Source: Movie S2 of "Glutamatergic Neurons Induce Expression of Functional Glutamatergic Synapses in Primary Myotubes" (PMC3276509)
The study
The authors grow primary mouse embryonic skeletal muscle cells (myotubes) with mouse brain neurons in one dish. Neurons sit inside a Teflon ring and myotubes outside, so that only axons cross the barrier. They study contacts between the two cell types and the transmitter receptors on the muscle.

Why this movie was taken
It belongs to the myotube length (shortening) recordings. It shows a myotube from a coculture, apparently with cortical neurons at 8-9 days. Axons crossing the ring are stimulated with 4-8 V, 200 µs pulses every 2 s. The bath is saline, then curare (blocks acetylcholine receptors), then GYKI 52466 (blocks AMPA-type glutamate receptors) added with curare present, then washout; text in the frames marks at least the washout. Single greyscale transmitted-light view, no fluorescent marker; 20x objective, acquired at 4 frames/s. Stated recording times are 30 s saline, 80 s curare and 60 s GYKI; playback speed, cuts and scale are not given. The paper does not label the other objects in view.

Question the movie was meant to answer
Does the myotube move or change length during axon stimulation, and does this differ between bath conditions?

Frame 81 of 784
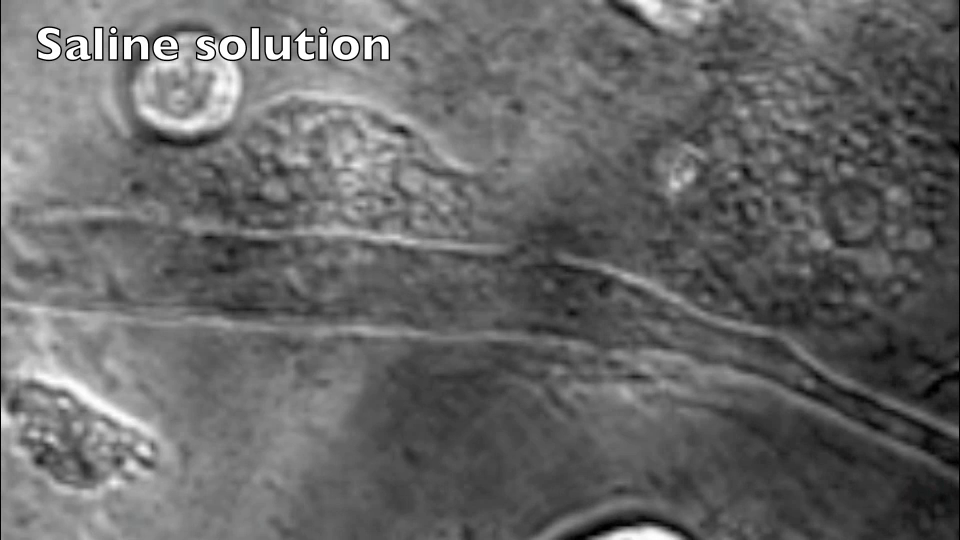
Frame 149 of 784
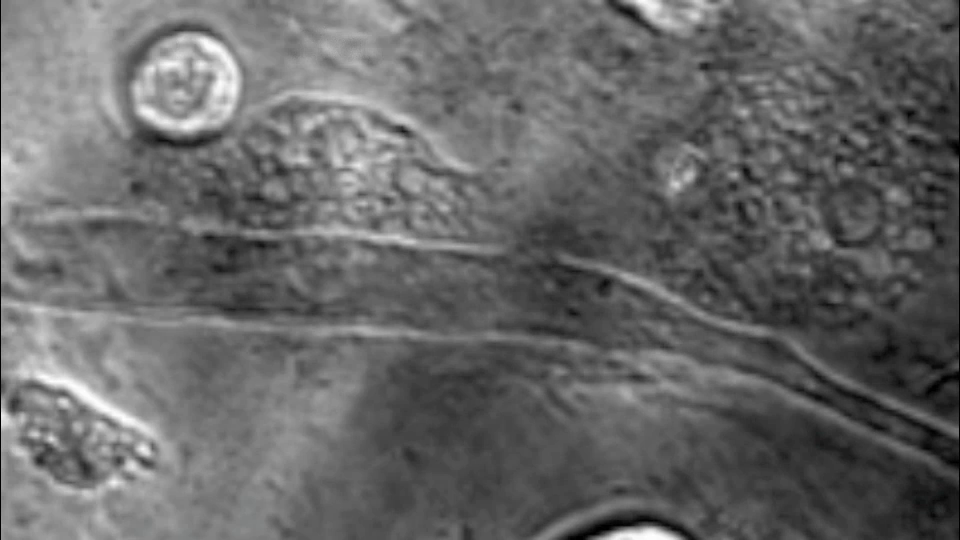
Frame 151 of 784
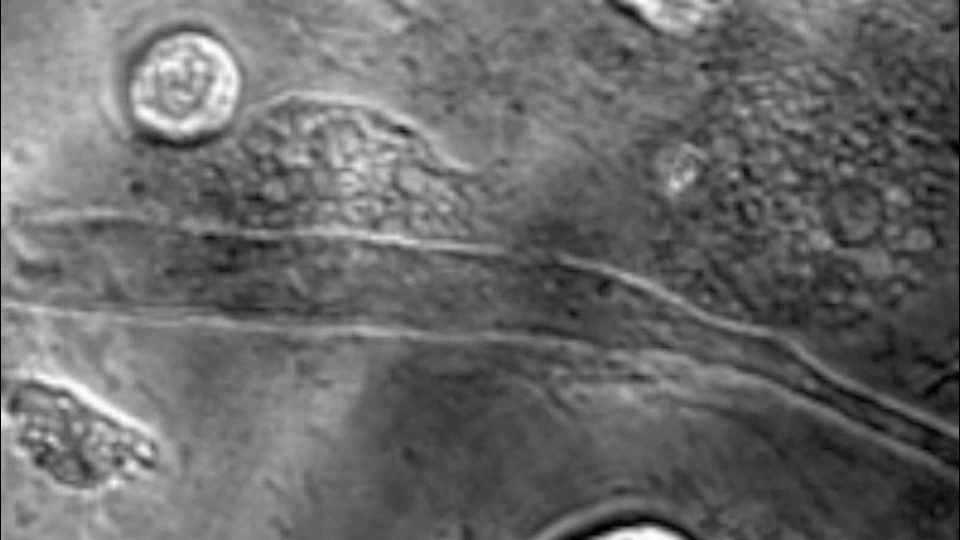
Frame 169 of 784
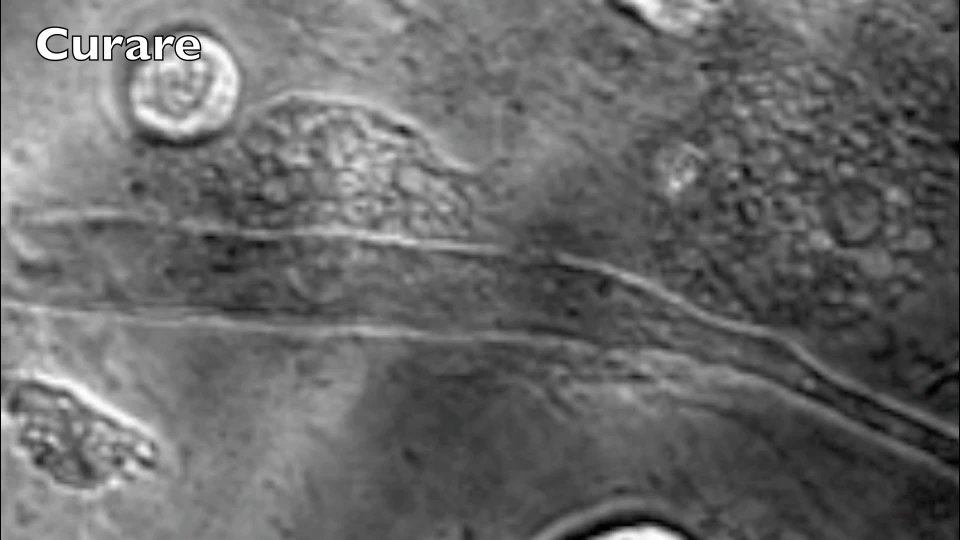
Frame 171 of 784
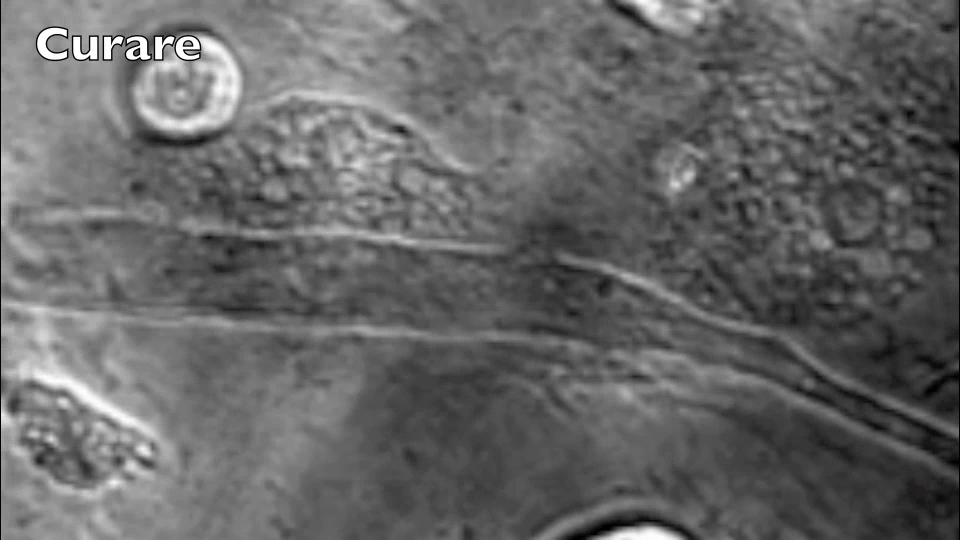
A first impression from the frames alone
The three twitching baths appear to be one recording shown three times. The four full twitches peak at 11, 53, 97 and 141 under saline, at 179, 221, 265 and 309 under curare, and at 623, 665, 709 and 753 under washout. The offsets are exactly 168 and 444 frames for every beat. The free rounded cell follows the same path and the faint texture between beats coincides. A living muscle paced by axons should not reproduce unrelated drift and noise after two solution changes. The equal twitch size in saline and curare, and the recovery on washout, are therefore not independent measurements within this movie. The reason is unknown; an editing choice for illustration is possible.

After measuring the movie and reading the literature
Three drug conditions show the same muscle footage
In this published movie, the four full muscle twitches labelled saline, curare and washout are one short recording shown three times, so the movie cannot itself show that curare did nothing or that washing restored the twitch.

First, what could not be tested: the original time-stamped recordings are not available, and two Corrections listed for the paper could not be opened, so they may already address this.

The movie is meant to show a mouse myotube, driven by cortical axons, twitching in saline, still twitching when curare blocks acetylcholine receptors, falling silent when AMPA receptors are blocked, and recovering on washout. New recordings could give similar twitches. A loose cell nearby, however, would not wander along one path three times.

It does. Its drift under saline recurs under curare and washout with correlation 0.98, and only 0.15-0.20 when shifted by one beat. Each of the four full twitches is best matched by its own-numbered twin in 12 of 12 pairings. Background residuals pick the same lags, also between twitches, and find no match in the antagonist clip. Frame by frame, 52-60 of 73 saline frames land within two frames of the predicted partner, against 2-4% by chance. The quarter that miss, and the modest correlations, are what re-encoded copies would give (inference).

One unbroken run, 171-423, thus supplies saline, curare and washout. In its tail, around and after the change to the antagonist title, beats are weaker. The short join at 151-169 probably reuses that tail: 10 of 10 frames match in order over the whole field, but only 2 of 10 in background alone. Only 425-613 is separate, refocused, and without beats.

The companion calcium movie repeats the practice: 10 of 11 transients are copies, one washout transient is new, and antagonist frames reappear under washout.

So neither movie independently shows that curare leaves the response unchanged, and Movie S2 shows no independent recovery. Silence in the antagonist clip is real in the pixels, though its bath cannot be verified. The paper's conclusion does not rest on the movies: Fig 1C plots three myotubes, curare near 111% and washout near 88%, values identical clips alone would not give. Fig 1B thumbnails are too saturated to judge. The source bath and the reason are untested; assembly of a short illustration is likeliest (inference).

The text and legends do not mention reuse. The nearest case opened is an acknowledged duplicated supplementary video. This is a presentation artefact, not biology.

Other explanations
(a) Three real recordings that look alike because pacing is regular: under 1%. Against: one beat's shift drops drift match from 0.98 to 0.15-0.20; 12 of 12 beats pair with their own number. For: about a quarter of single frames miss the lag, but re-encoding explains that (inference).
(b) Fixed dirt, illumination or camera pattern: under 1%. Window means were removed; a fixed pattern would not choose one lag.
(c) Compression or title artefact: under 1%. Text band excluded; re-encoding weakens copies but cannot create matching drift.
(d) Accidental insertion of a wrong clip: about 25%. For: simple file error is known. Against: both movies show reuse, in different ways.
(e) The plotted data also come from reused footage: no evidence. Fig 1C has curare about 111% and washout about 88% with error bars, n=3, which identical clips alone would not give. Fig 1B thumbnails are saturated and too small to judge.

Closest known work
Nearest opened: PMC9341042, a correction saying one supplementary video was mistakenly a duplicate of another for a different condition. Same: identical footage under two conditions. Differs: whole-file mix-up, acknowledged; here reuse is inside one captioned file. PMC4941872, opened at passages: survey that classes identical panels for different conditions as simple duplication, most likely honest error; stills, not movies. PMC13558592, listing only: automatic frame-duplication detection; method only. PMC6770210, opened at passages: review of glutamate at the neuromuscular junction; returned passages do not discuss these movies. Left as new: only that these two movies are affected.

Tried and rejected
Regular pacing: rejected by wrong-beat controls. Fixed pattern: rejected by mean removal and quiet windows. 425-613 as another copy: no lag. First trace comparison used the wrong saline-washout lag (444 for 612) and gave a false mismatch; corrected in a check. A first join test by single-frame residuals was weak, r 0.12-0.32. Raw self-difference was not relied on. The printed beat tally in a check is a script error; rows were read instead.

